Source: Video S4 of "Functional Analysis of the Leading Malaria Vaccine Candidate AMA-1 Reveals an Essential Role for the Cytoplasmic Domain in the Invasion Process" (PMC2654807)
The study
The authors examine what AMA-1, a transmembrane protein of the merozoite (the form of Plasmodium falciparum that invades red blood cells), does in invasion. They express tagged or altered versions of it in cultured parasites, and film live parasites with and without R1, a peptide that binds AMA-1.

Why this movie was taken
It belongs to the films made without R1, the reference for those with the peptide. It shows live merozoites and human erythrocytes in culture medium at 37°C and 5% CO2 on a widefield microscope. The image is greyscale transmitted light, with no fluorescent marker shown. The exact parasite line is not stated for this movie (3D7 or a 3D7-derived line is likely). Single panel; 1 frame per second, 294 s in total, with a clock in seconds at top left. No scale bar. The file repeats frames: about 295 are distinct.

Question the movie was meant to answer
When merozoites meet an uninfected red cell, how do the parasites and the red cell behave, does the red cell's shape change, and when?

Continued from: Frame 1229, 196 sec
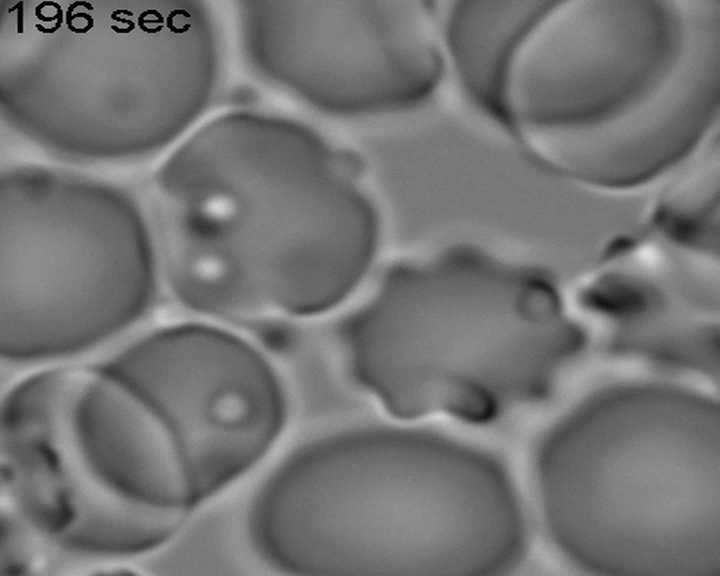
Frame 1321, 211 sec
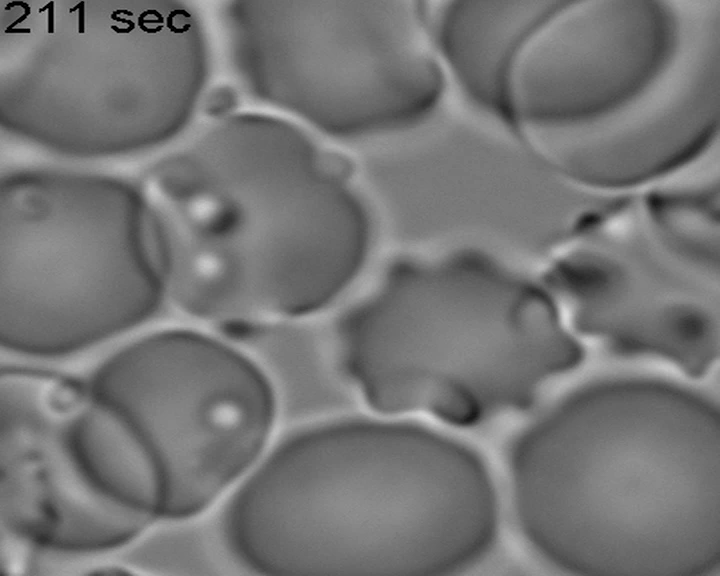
The recovered large erythrocyte stays free of crenation, but its membrane remains locally mobile. It rounds by 201 s, then its upper-left margin becomes shaded and folded from 206 s and is still so at 211 s, when it overlaps the left cell. Contact probably contributes, as may an attached parasite there, and no spikes spread from the site. Its two bright bodies keep their spacing while the upper one's dark partner moves from its left side to its right by 211 s. This continued motion favours a loosely tethered or separate surface body for the dark partner, but says little about whether the bright ones are inside.

The free body below this host rocks in the gap, then lies wedged between it and the front cell by 211 s, contacting both without obvious deformation. The front cell rounds as the overlap narrows, keeping its parasite in place and its membrane uncrenated. The previously crenated cells to the right stay spiculated, so recovery is specific to the host that crenated during this film.

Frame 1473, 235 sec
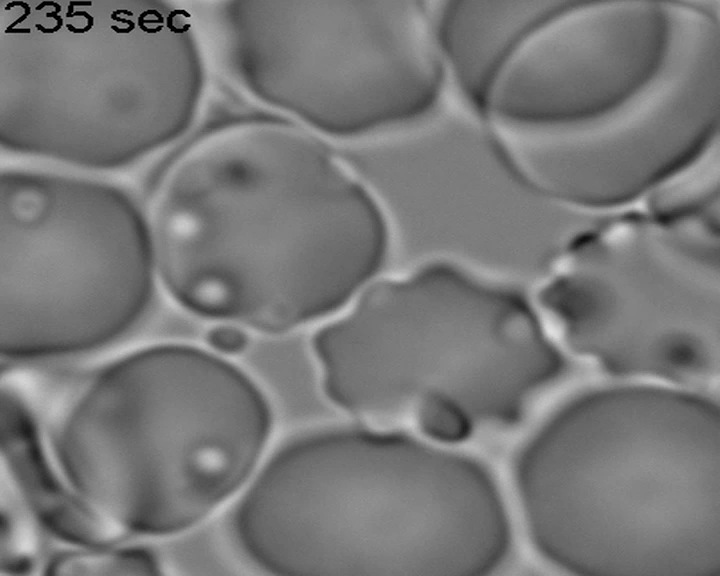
The recovered large erythrocyte completes its return to a smooth, nearly round cell. The fold on its upper-left side opens by 215 s, and it separates from the left cell by 223 s, so contact probably held much of that fold. The dark partner stays near the upper bright body until 223 s, then moves well away from it by 235 s. This favours a separate body over the single wobbling parasite I considered earlier. The two bright bodies remain, one now close to the lower rim, but internalization of these two is still unproven.

The rear partner of the overlapping pair folds from about 224 s, and by 235 s its outer side, which lies on the long-crenated neighbour, is a dark, steep fold. A small body at its upper rim comes to overlie the front cell at 231 s, then fades. Tilting or pressure between the neighbouring cells could explain both this and the blurred overlap; renewed traction is possible, but no spikes of its own are visible.

The front cell rounds without crenating, keeping its parasite. The free body stays in the gap, still extracellular.

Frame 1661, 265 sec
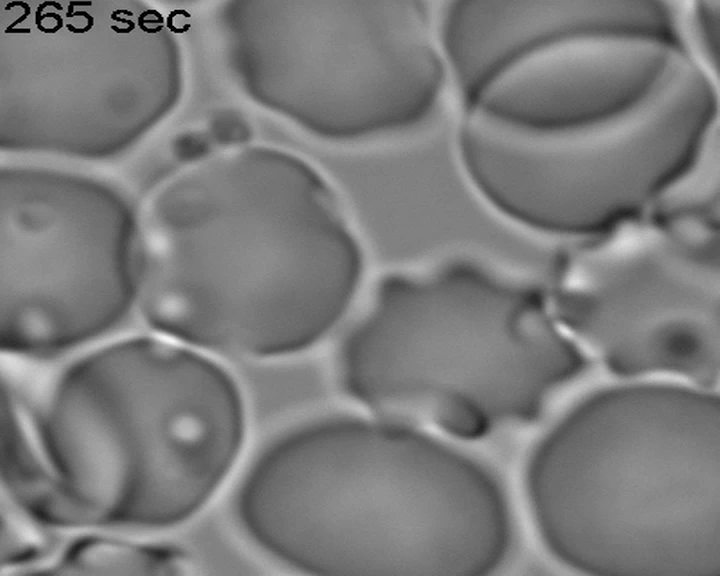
The recovered large erythrocyte stays free of crenation for another 30 s, with only a shallow notch at its upper-right margin from 260 s. Its two bright bodies hold their places near the side facing the left cell, as firmly attached or internalized parasites would. The dark partner, by contrast, slides over the face toward the upper rim at 236–238 s, crosses the outline at 239 s and lies in the gap just above by 240 s, so it was a body on the surface that had never entered. Two bodies lie in that gap by 265 s.

The long-free body leaves the lower gap: it goes out of focus at 245 s, and a body lies at the front cell's upper rim at 250 s and again from 260 s, with little deformation. This is probably late reversible contact, without evidence of commitment. The front cell keeps its original parasite.

Another body shifts around the overlap while the rear partner stays folded but unspiculated, favouring tilting or traction over echinocytosis. The left cell is indented again where the recovered host presses on it.

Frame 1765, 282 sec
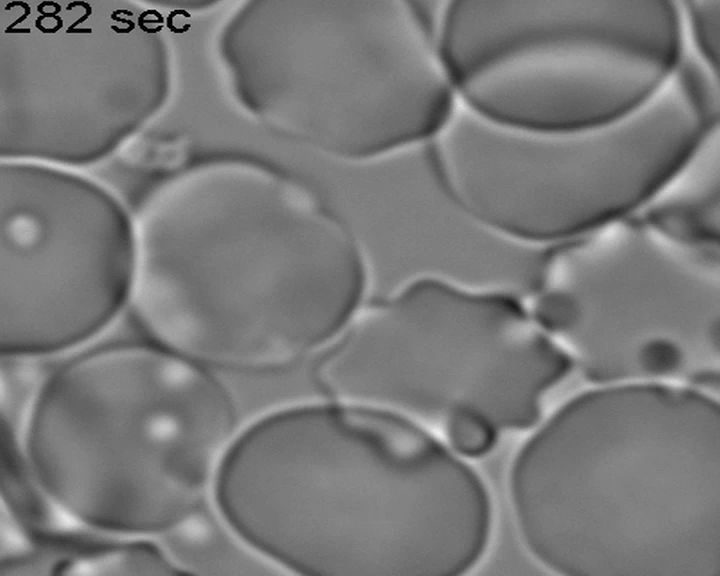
A late-arriving merozoite moves over the front cell without provoking crenation. From the upper rim at 265 s it comes to lie well over the face by 271 s, beside the original parasite, and stays close to it until about 279 s before separating slightly. This mobility, with no lasting fold, fits weak surface attachment better than residence inside. The original parasite holds its place, so it is more firmly held or internal, still undecided.

The recovered large erythrocyte stays smooth and becomes rounder by 279 s, while the left cell's indentation springs out, again as expected for contact. Its two bright bodies fade as focus shifts at 279 s, so this is not evidence of entry. The pair in the gap above stays together and keeps turning, probably extracellular merozoites or debris.

The oval cell below develops a small fold from 268 s where the crenated neighbour overlaps it, larger by 282 s. Pressure from that cell is likely, though a bright body there could be a merozoite.

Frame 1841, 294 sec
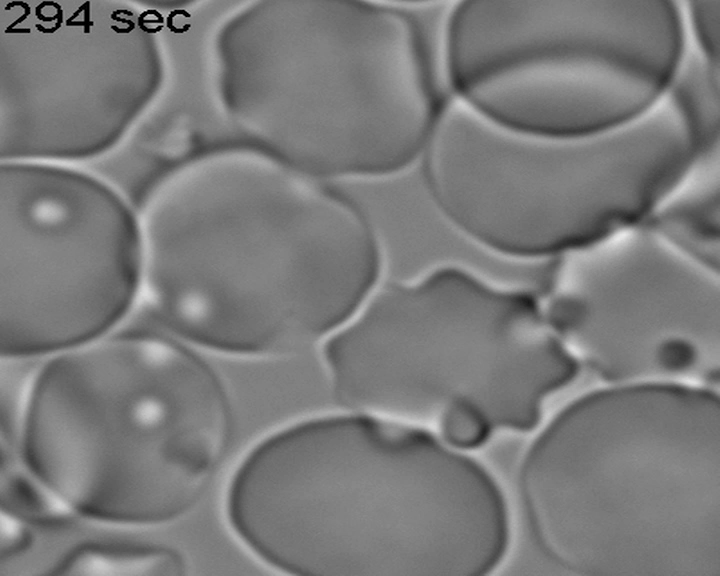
The recovered large erythrocyte ends the film smooth, about two minutes after its crenation eased, so its echinocytosis was a reversible physiological episode. Its two bodies regain contrast from 288 s and are both distinct by 290–292 s, confirming that their fading was a focus effect. One lies well inside the outline, while the other merges at 294 s with the junction beside the left cell; attachment and residence inside both remain possible for these two.

The late-arriving merozoite on the front cell edges back toward the rim, supporting mobile surface contact, while the original parasite holds its place. Neither provokes crenation. The oval cell's fold shrinks to a shallow notch by 286 s as its overlap with the crenated neighbour lessens, supporting pressure as the main cause, though a bright body remains there.

Overall, brief deformations accompany contact, a merozoite appears to sink through the large erythrocyte's rim at 46–52 s, and about 30 s later that host alone crenates, then recovers. That sequence fits invasion with AMA-1 unobstructed, although the parasite's depth inside the host was never measured.

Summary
Merozoites released from a ruptured schizont cannot swim, so they reach new erythrocytes by dispersal and attach. From other work, adhesins and the actomyosin motor then deform the host, rhoptry discharge supplies the RON complex, and AMA-1–RON binding helps form the tight junction used for entry. Here the cluster disperses within 8 s and merozoites contact several hosts. From 12 s, membranes flatten, crease and pucker near parasites, usually springing back within seconds, as spectrin-backed membrane should when local traction stops. At 46–48 s one merozoite forms a dome across the large erythrocyte's rim; by 51–54 s the rim is smooth with a faint disc behind it, which is probably entry. A second, tapered merozoite crosses this host at 66–69 s and pulls up a fold. Crenation spreads from that side from 79–83 s and is complete by 94 s. The host re-expands from about 152 s, is mostly smooth by 167 s, and stays uncrenated to 294 s. The left cell deforms strongly at 118 s but recovers by 122 s. The front cell carries a parasite throughout much of the film without crenating.

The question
The movie answers most of this. Merozoites contact several cells, shift between them, and sometimes stay put. Red cells change shape in two ways: brief deformation near parasites (12–20, 46–65 and 118 s), and one sustained crenation, starting at 79–83 s, full by 94 s and largely reversed by 167 s. Deformation therefore precedes probable entry (46–52 s), and crenation begins about 30 s after it, close to the mean of 31–38 s after internalization in other work (PMC4344246). Depth is not measured, so entry is likely rather than proven, and bodies seen over cells later (196, 294 s) could be attached or internal. Crenation alone does not report entry: in this study's films with R1, hosts also crenate, and parasites hold deep folds for tens of seconds. AMA-1's role needs those films.

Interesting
1. The host recovers about 90 s after crenation begins, faster than the 5–10 minutes reported for invaded cells (PMC4344246). Its body, spikes aside, covers about half its earlier area at 106–140 s and nearly regains its area just before crenation by 167 s. I am confident of the recovery, but volume loss is not measured, since sphering and tilt also shrink the outline. The cause is open: Gardos-channel inhibition did not prevent echinocytosis (PMC8206130), and lipid imbalance is an alternative. Volumetric imaging with a lipid-asymmetry reporter would test this.

2. The front cell's parasite sits in a dark crescent at the rim at 42–61 s, then lies just inside the outline to 294 s without crenating. This could be entry without echinocytosis, which followed only about three quarters of 3D7 invasions in other work (PMC4344246), or stalled attachment. A film with R1 also shows a lasting body on an uncrenated cell, so persistence does not decide. Labelled merozoites and a host-membrane dye, imaged in 3D, would.

3. The tapered merozoite arrives on a host that another has probably just entered, and the crenation starts on its side. It might add rhoptry material or merely be caught in the changing membrane. My confidence is low, because both parasites precede crenation. A rhoptry-discharge reporter could separate them.

